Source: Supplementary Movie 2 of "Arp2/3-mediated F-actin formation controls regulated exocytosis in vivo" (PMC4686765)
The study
The authors image dissected, living salivary glands from late third-instar Drosophila larvae, cultured ex vivo, to follow individual secretory granules and the cytoskeleton during hormone-triggered secretion.

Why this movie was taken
It is part of the basic description of secretion, with no drug or RNAi treatment mentioned. A secreting gland is filmed live by confocal microscopy in a single two-colour panel. Green is Sgs3-GFP, a tagged mucin-type cargo protein carried in large secretory granules (about 3-8 µm across) and released into the gland lumen. Red is Myr-tdTomato, a membrane-anchored fluorescent protein used here as a marker of the apical plasma membrane, which faces the lumen. The printed clock runs from 00:00:00 to 00:29:55, read here as hours:minutes:seconds, so about 30 min; the frame interval is not stated. Scale bar 5 µm.

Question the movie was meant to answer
What do individual granules, their cargo and the apical membrane do over time in a secreting gland?

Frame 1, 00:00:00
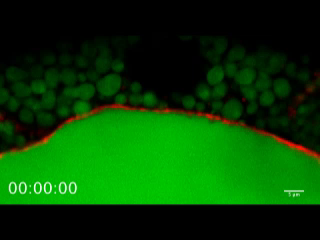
The larval salivary gland is a tube of giant polyploid secretory cells around a lumen. By late third instar, these cells are packed with mucin granules of "glue" that later sticks the pupa to a surface. A pulse of the steroid hormone ecdysone triggers their release: granules dock, fuse with the apical membrane and empty into the lumen. Because a granule several microns wide adds a lot of membrane and holds viscous cargo, the cell must both drive the cargo out and deal with the added membrane. Myr-tdTomato should reveal fusion if it spreads from the apical surface onto a granule, and Sgs3-GFP should show when the cargo leaves.

Secretion is already well under way, since the lumen is distended with Sgs3-GFP and bows into the epithelium, yet many granules remain in the cytoplasm. They surround a granule-free area that is probably the nucleus, and fainter membrane on either side probably marks borders with neighbouring cells. Granule cargo is dimmer than lumenal cargo, perhaps because acidity or dense packing weakens GFP before release. Several granules lie against the apical membrane, one of them brighter than most, but none has a clear Myr-tdTomato outline, so I cannot call any of them fused yet.

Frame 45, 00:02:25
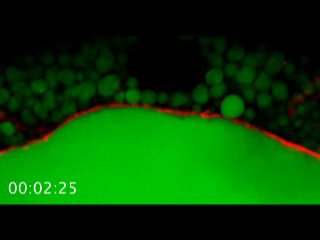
The large granule docked at the apical membrane has probably fused with it. It stays dim and slightly oval until 01:35, brightens unevenly within about 10 seconds, and by 02:00 is round, slightly larger and about three-quarters as bright as the lumen; it is still full at 02:25. A pore to the lumen would explain this: Sgs3-GFP brightens as the granule's interior equilibrates with lumenal fluid, while fluid or membrane entry rounds it up. Its Myr-tdTomato outline is not clear, so membrane mixing remains unproven, but the apical membrane beneath it has become fainter.

A smaller neighbour is further along. It brightened at about 01:00, shrinks by 02:00 and has gone, leaving a thickened Myr-tdTomato patch that may be its collapsed membrane. Two small bright granules present in the first frame, one apical and one below the nucleus, shrank and faded within 20-30 seconds, so they had probably already fused, although loss of focus is possible. Another granule below the nucleus is now brightening. Most granules remain dim, so release is granule by granule, not a synchronous burst.

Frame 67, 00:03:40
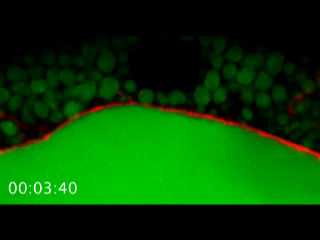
The large fused granule empties into the lumen by shrinking: it narrows toward the apical membrane by 02:40, is little more than half its peak width by 03:00 and is almost gone by 03:10. This strengthens the case for fusion. Its Sgs3-GFP stays fairly bright until about 03:00 while most of its volume disappears, so the cargo is being expelled, not merely diluted through an open pore. Other work on these glands shows actomyosin around fused granules squeezing them [PMC10501449]; that probably happens here, but neither protein is labelled.

From 03:10 to 03:20 the shrunken granule carries a faint, hazy Myr-tdTomato outline, which fades by 03:40 as the apical membrane, thinned while the granule was full, becomes thick and smooth again. Labelled membrane is therefore present on the spent granule, and is probably crumpled before being absorbed or retrieved. Neighbouring granules have not yet filled the vacated cytoplasm.

The brightened granule below the nucleus also shrinks and disappears by 03:20, leaving a small Myr-tdTomato patch, and a smaller one beside it follows by 03:40. Farther along the apical membrane, another granule has brightened and may be the next to have fused.

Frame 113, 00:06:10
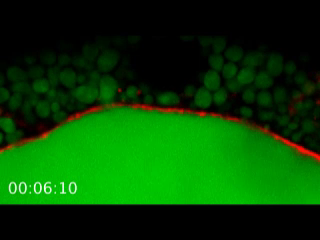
The cell runs another granule through the full release cycle, now with a view of its opening. A dim granule between nucleus and apical membrane becomes bright, round and about a third wider within five seconds at 04:05, so swelling is clearer than before. Fluid entering through a fusion pore and hydrating the mucin would explain this, perhaps with added membrane. It has shrunk markedly by 04:30, and from about 04:35 to 04:55 it is a small cone broadly continuous with lumenal Sgs3-GFP, under only a weak arch of Myr-tdTomato; it is gone by 05:10. The membrane there then becomes continuous and thick again by 05:30, suggesting that an opening closed or the granule membrane flattened into the surface. No clear rim forms around it.

Two blurrier granules release over the same minute: the one that had brightened farther along shrinks away by about 04:40, and another near the far cell border brightens at 04:00 and fades by 04:40.

A Myr-tdTomato spot sharpens near the vacated site by 05:30; it may be retrieved membrane, but its origin is not visible.

At 06:10 a blurred Sgs3-GFP body brightens abruptly between the large neighbouring granule and a newly thinned stretch of apical membrane. The large granule's own outline and dim upper part are unchanged, so a second granule just outside the focal plane has probably fused.

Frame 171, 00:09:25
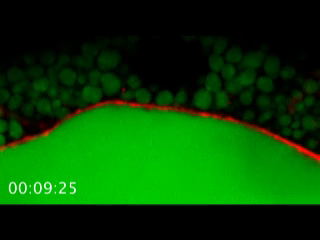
The cell is between clear release events here and is restocking its apical surface. The blurred bright body overlapping the large granule beside the nucleus fades by 06:45, about 35 seconds after it lit up, consistent with a small granule outside the focal plane releasing its cargo, although defocus could also dim it. The large granule itself stays dim and intact to 09:25. Myr-tdTomato remains thin there until about 07:15, then is continuous and thicker by 07:50, consistent with the surface being restored after that release.

Below the nucleus, a dim granule moves down beside its neighbours and lies close to the apical membrane by 09:25, the first sign here of cytoplasm near the surface being refilled. Motor transport, crowding or drift through focus could explain this. The granules now lining that membrane stay dim and unrimmed, so proximity alone does not trigger fusion.

One Myr-tdTomato spot persists in the cytoplasm while its companion fades, so their fate stays unclear.

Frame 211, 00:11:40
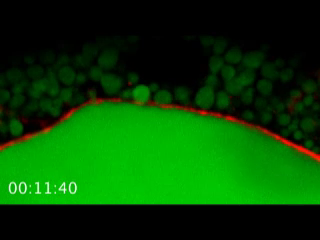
The cell releases an unusually large granule and appears to start on another beside it. The first stays dim and oval until 00:10:10, then by 00:10:30 is bright, round and about 40% wider. Rounding alone would not explain so much growth: fluid entry through a pore probably hydrates the mucin, while the granule gains or unfolds membrane, though a shift in focus could exaggerate it. It holds that size at 00:10:55, is slightly smaller and dimmer by 00:11:15 and is gone by 00:11:40. Filling is therefore fast, followed by a pause of at least 25 seconds before rapid emptying, perhaps while a contractile coat assembles or the pore widens.

Myr-tdTomato is thin at its base while it is full. The collapsed granule leaves a narrow stalk carrying Myr-tdTomato and residual Sgs3-GFP, the best sign yet that its membrane crumples at the apical surface. The vacated cytoplasm is still empty.

The granule below the nucleus, dim at 00:11:15, is now bright and has probably fused.

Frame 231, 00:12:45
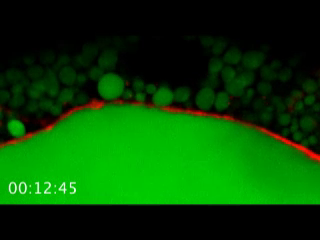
The cell starts new release events before finishing the last one. The granule below the nucleus, bright at 11:40, shrinks gradually over a thinned stretch of Myr-tdTomato and is only a small remnant at 12:45. It takes about a minute and dims on the way, so weaker squeezing, a narrow pore or drift out of focus could contribute.

Three more granules brighten within about 15 seconds. The large one beside the nucleus, dim and oval at 12:20, is bright, round and about a quarter wider by 12:35. A gap separated it from the apical membrane and only now nearly closes, so any pore probably lies outside this plane; fusion with the neighbouring collapsed granule is possible but unproven. At 12:40 one beside the emptying granule brightens, and at 12:45 one farther along, perhaps in the next cell. Chance could explain this clustering.

The earlier stalk loses its Sgs3-GFP and compacts into a thick Myr-tdTomato patch, strengthening the case that spent granule membrane folds into the apical surface and lingers for over a minute.

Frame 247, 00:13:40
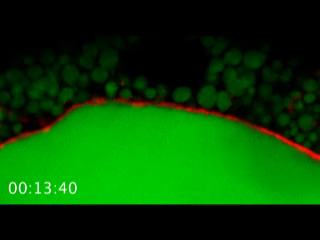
The cell finishes three overlapping releases, each granule shrinking at its own pace. The large granule beside the nucleus contracts steadily for almost a minute, staying bright until about 00:13:30. By 00:13:40 it is a small, dimmer remnant tapering toward the apical membrane, which favours a direct, partly out-of-plane connection to the lumen over fusion with its collapsed neighbour.

The granule below the nucleus gives the clearest opening so far: as it shrinks into a broad-based cone, Myr-tdTomato is interrupted beneath it and Sgs3-GFP appears continuous with the lumen. It is nearly gone at 00:13:40, with Myr-tdTomato still thin there. Farther along, the third granule rounds and widens while dimming, consistent with incoming fluid diluting its cargo, then collapses between 00:13:20 and 00:13:40.

Between the first two, the earlier remnant disappears and Myr-tdTomato thickens at its site, probably folded spent membrane. Continuous shrinkage fits active squeezing, but no force-generating protein is labelled.

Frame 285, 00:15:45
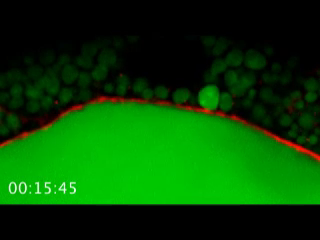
The cell finishes its cluster of releases, pauses, then starts another. The remnant beside the nucleus is gone by 00:14:00, and the thick Myr-tdTomato beneath that region becomes a thinner, smoother line, consistent with spent membrane being flattened or retrieved. Dim granules now sit in the vacated cytoplasm, so the cell is restocking here, by transport, crowding or drift into focus. On the sloping part of the apical membrane, a small granule looks brighter at 00:14:20, shrinks by 00:14:40 and is gone by 00:15:00, probably another release.

The large granule beyond the nucleus stays close to the membrane, dim and unchanged until 00:15:25. By 00:15:45 it is bright, only slightly larger, and touches the apical surface, so it has probably just fused. Its uneven Sgs3-GFP may mean that fluid has not fully mixed with the cargo. An adjacent granule stays dim, suggesting that fusion is triggered granule by granule. Myr-tdTomato still shows no clear pore or rim.

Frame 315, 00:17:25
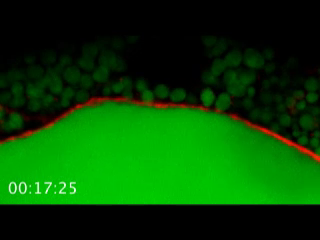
The large granule beyond the nucleus completes its filling, then starts to empty, which supports its having fused by 15:45. Its patchy Sgs3-GFP is uniform by 16:00, consistent with incoming lumenal fluid loosening and mixing the condensed mucin. It becomes spherical and ends about 20% wider by 16:50, dimming by about a fifth, as continued hydration would predict. Shrinkage is only slight at 17:10, but by 17:25 the granule is about half its peak width. Filling and holding thus last about a minute and collapse is much faster, perhaps because contraction around the granule takes time to build.

The remnant is clearly dimmer, so dilution or partial loss of focus may contribute. No clear Myr-tdTomato rim forms, but Myr-tdTomato beneath the granule drops to less than half by 17:00, consistent with an opening or with apical membrane being displaced or drawn into the granule.

The adjacent granule stays dim despite prolonged contact, so the two do not appear to mix contents. Below the nucleus, a smaller granule now reaches the apical membrane and looks somewhat brighter, possibly newly fused.

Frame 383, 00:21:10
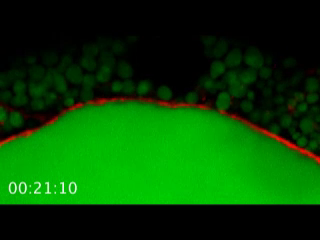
The cell exposes the membrane of a spent granule, then runs another full cycle. As the large granule beyond the nucleus shrinks to about 2 µm, a closed Myr-tdTomato ring surrounds its last Sgs3-GFP from 17:30 to 17:45. The ring strengthens several-fold as the cargo goes, so label too dilute to see on the full granule is probably being concentrated, or membrane is flowing in or gathering into this plane. The granule keeps its own sac-like outline as it shrinks, so its membrane crumples rather than simply opening flat.

The empty sac becomes a stalk by 18:10. By 18:30 a Myr-tdTomato speck has separated from its tip while the base spreads along the surface as a thick patch. Part of the membrane may thus be pinched off and part absorbed, though a thin link outside this plane is possible. The speck persists to 20:35 and is fainter at 21:10. The small granule below the nucleus is gone by 18:00, so it had probably fused too.

The oval granule below the nucleus, dim and docked until 19:05, is bright, rounder and larger at 19:10, with Myr-tdTomato thin beneath it. It is about half as wide but still bright at 19:55, and gone by 20:15, so its cargo is again expelled rather than simply diluted. Myr-tdTomato beneath it is then continuous and thicker. The large granule next to the earlier release stays dim and intact.

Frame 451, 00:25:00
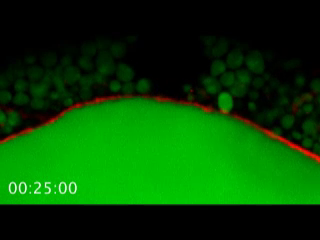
The cell now shows that switching a granule into its bright state and emptying it are separable steps. The large oval granule beyond the nucleus, which stayed dim beside the earlier release, brightens over about 20 seconds, slower than the 5-10 seconds typical here, and is bright by 21:35. It has probably fused, yet it is still full at 25:00, after more than three minutes, whereas most others emptied within one to two. It barely widens and stays oval, tapering to a base where Sgs3-GFP meets overlapping Myr-tdTomato, which does not thin steadily as it did under other full granules. A narrow or resealed pore, or delayed squeezing by actomyosin, could explain the stall; neither pore width nor contraction is visible.

The cell can still empty granules nearby: the one below the nucleus stays dim until 23:35, brightens at 23:40, is about a third wider by 24:00 and is gone by 24:45. The stall is therefore local to one granule. Between them, one small granule flattens against the apical membrane at about 23:00 and fades. Another, in view from about 24:05, shrinks after 24:40 into a faint Sgs3-GFP remnant carrying Myr-tdTomato next to the apical membrane, so it has probably released. The space below the nucleus is not yet refilled.

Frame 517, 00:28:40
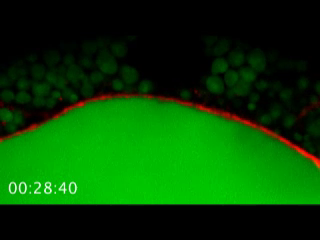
The stalled granule abruptly resumes and finishes its release, so its hold was a long delay, not a permanent failure. It stays bright and oval until 26:05, about 4.5 minutes after brightening, then within five seconds is round, slightly brighter and about a third wider at similar height. This late swelling resembles what most granules do as they brighten, and suggests that its pore had been narrow or had resealed, then widened or reopened and let in fluid; added membrane could also contribute. In these glands some granules swell and detach repeatedly before a productive fusion [PMC10501449]. By 26:50 it is smaller and clearly dimmer, and by about 27:05 only a trace remains, so dilution or defocus may accompany expulsion.

Myr-tdTomato thickens at its base from 26:50, holds traces of Sgs3-GFP at 27:25, and merges into a continuous band by 28:40, consistent with spent membrane folding into the apical surface.

Nearer the nucleus, a small granule touching the membrane brightens slightly at about 27:20 and is gone by 28:05, possibly another release. Neighbouring dim granules remain, and the large vacated space is not yet refilled.

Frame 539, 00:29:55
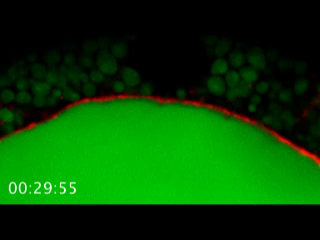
The cell rests between releases and remodels its apical surface. No granule brightens, swells or collapses here, including the small one beyond the nucleus that hovers just short of the membrane, so the movie ends with many granules still in store. The granule beside the nucleus only dims, without first becoming bright, so it more likely drifts out of focus than secretes.

Where the stalled granule emptied, the thick Myr-tdTomato band thins by 29:55 and a small fold dips toward the lumen. Elsewhere the apical membrane also becomes slightly uneven. Surplus granule membrane is probably still being spread or retrieved, while changing tension buckles the surface; slight focus drift could add to this. Myr-tdTomato persists near the nucleus as a small, partly ring-like cluster, perhaps retrieved membrane, but nothing is seen leaving the surface in this interval.

The vacated cytoplasm is still largely empty more than two minutes after that release, so restocking is slower here than emptying. Throughout, I never saw a Myr-tdTomato rim around a full granule; the one clear ring surrounded a granule that had already lost most of its cargo. Fusion is therefore inferred mainly from Sgs3-GFP brightening, swelling and loss, with that ring showing that labelled membrane does surround a spent granule.

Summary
Salivary gland cells store Sgs3-GFP glue mucin in large granules and release them one at a time across the apical membrane, with roughly twenty probable releases in 30 minutes. A granule beside the lumen stays dim, then usually brightens within 5-10 seconds, rounds and swells by about 20-40% in width, probably as a fusion pore admits lumenal fluid. It then shrinks toward the membrane, often still bright, and disappears. Clear cycles ran at about 01:40–03:10, 04:05–05:05, 10:20–11:40, 15:45–17:45, 19:10–20:15 and 23:40–24:45. At 12:30–13:45 three releases overlapped, whereas little happened at 07:15–09:25 or after 28:40. One granule stalled, bright and full, from 21:35 to 26:05, swelled abruptly and was almost gone by 27:05. Myr-tdTomato usually fell to about half or less beneath filled granules, then thickened and smoothed after collapse. Once, at 17:30–17:45, it formed a closed ring around a shrinking granule, so spent membrane probably crumples before being spread or retrieved. Actomyosin probably helps squeeze granules, but it is not labelled. Many granules remain at 29:55, though space near the apical membrane has been only partly refilled.

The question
The movie answers it partly. For cargo the answer is clear: individual granules brighten, commonly swell, then shrink to nothing, usually within one to two minutes (01:40–03:10, 10:20–11:40, 19:10–20:15). The apical membrane stays broadly intact, with local thinning, then thickening and smoothing (02:20–04:00, 16:30–18:30). The best views of an opening are at 04:35–04:55 and 13:05–13:30, where Sgs3-GFP in a shrinking granule appears continuous with the lumen. The best view of granule membrane is the ring at 17:30–17:45, which becomes a stalk by 18:10, spreads into a surface patch and appears to shed a speck by 18:30. No Myr-tdTomato rim is resolved on full granules, so the movie cannot establish when membranes mix, how much granule membrane merges with the surface, or what drives expulsion. Some disappearances could be focus loss.

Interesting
1. Brightening, swelling and emptying look separable. One granule brightened slowly, held its cargo without swelling for about 4.5 minutes, then swelled within five seconds and emptied. Its base did not show the sustained Myr-tdTomato thinning seen under other full granules. Its pore may have been narrow or resealed; granules in these glands can fuse and detach repeatedly before release [PMC10501449]. Squeezing may also have been late: in the companion Sgs3-GFP and Lifeact movie, a bright granule persists for about eight minutes with no visible actin coat. I am fairly sure of the stall, unsure of the cause. Lumenal dye entry and live actin or myosin markers, imaged in three dimensions, would distinguish these.

2. Myr-tdTomato outlines a granule only after most cargo has left, then the patch outlasts it. Shrinkage may concentrate label that is too dilute to see on the full granule. The companion PLCδPH movie shows a faint rim on a still-large granule, and other work finds that mixing is limited and granule membrane crumples instead of integrating [PMC10501449]. Yet some granules here end as broad cones open to the lumen, so collapse may vary or only look different in section. High confidence in the ring, low in how membrane reaches it. A granule-membrane marker beside an apical marker, in three dimensions, would test it.

3. The apical membrane below the nucleus moves roughly 2–3 µm toward it between 00:00 and 29:55. The lumen may be expanding as cargo accumulates and the cell thins. Low to moderate confidence, because the shift is uneven, about 4 µm toward one end of the field and none at the other, and some granules also shift, so tilt or drift contributes. Measuring lumen and cell volumes, with secretion blocked as a control, would test it.

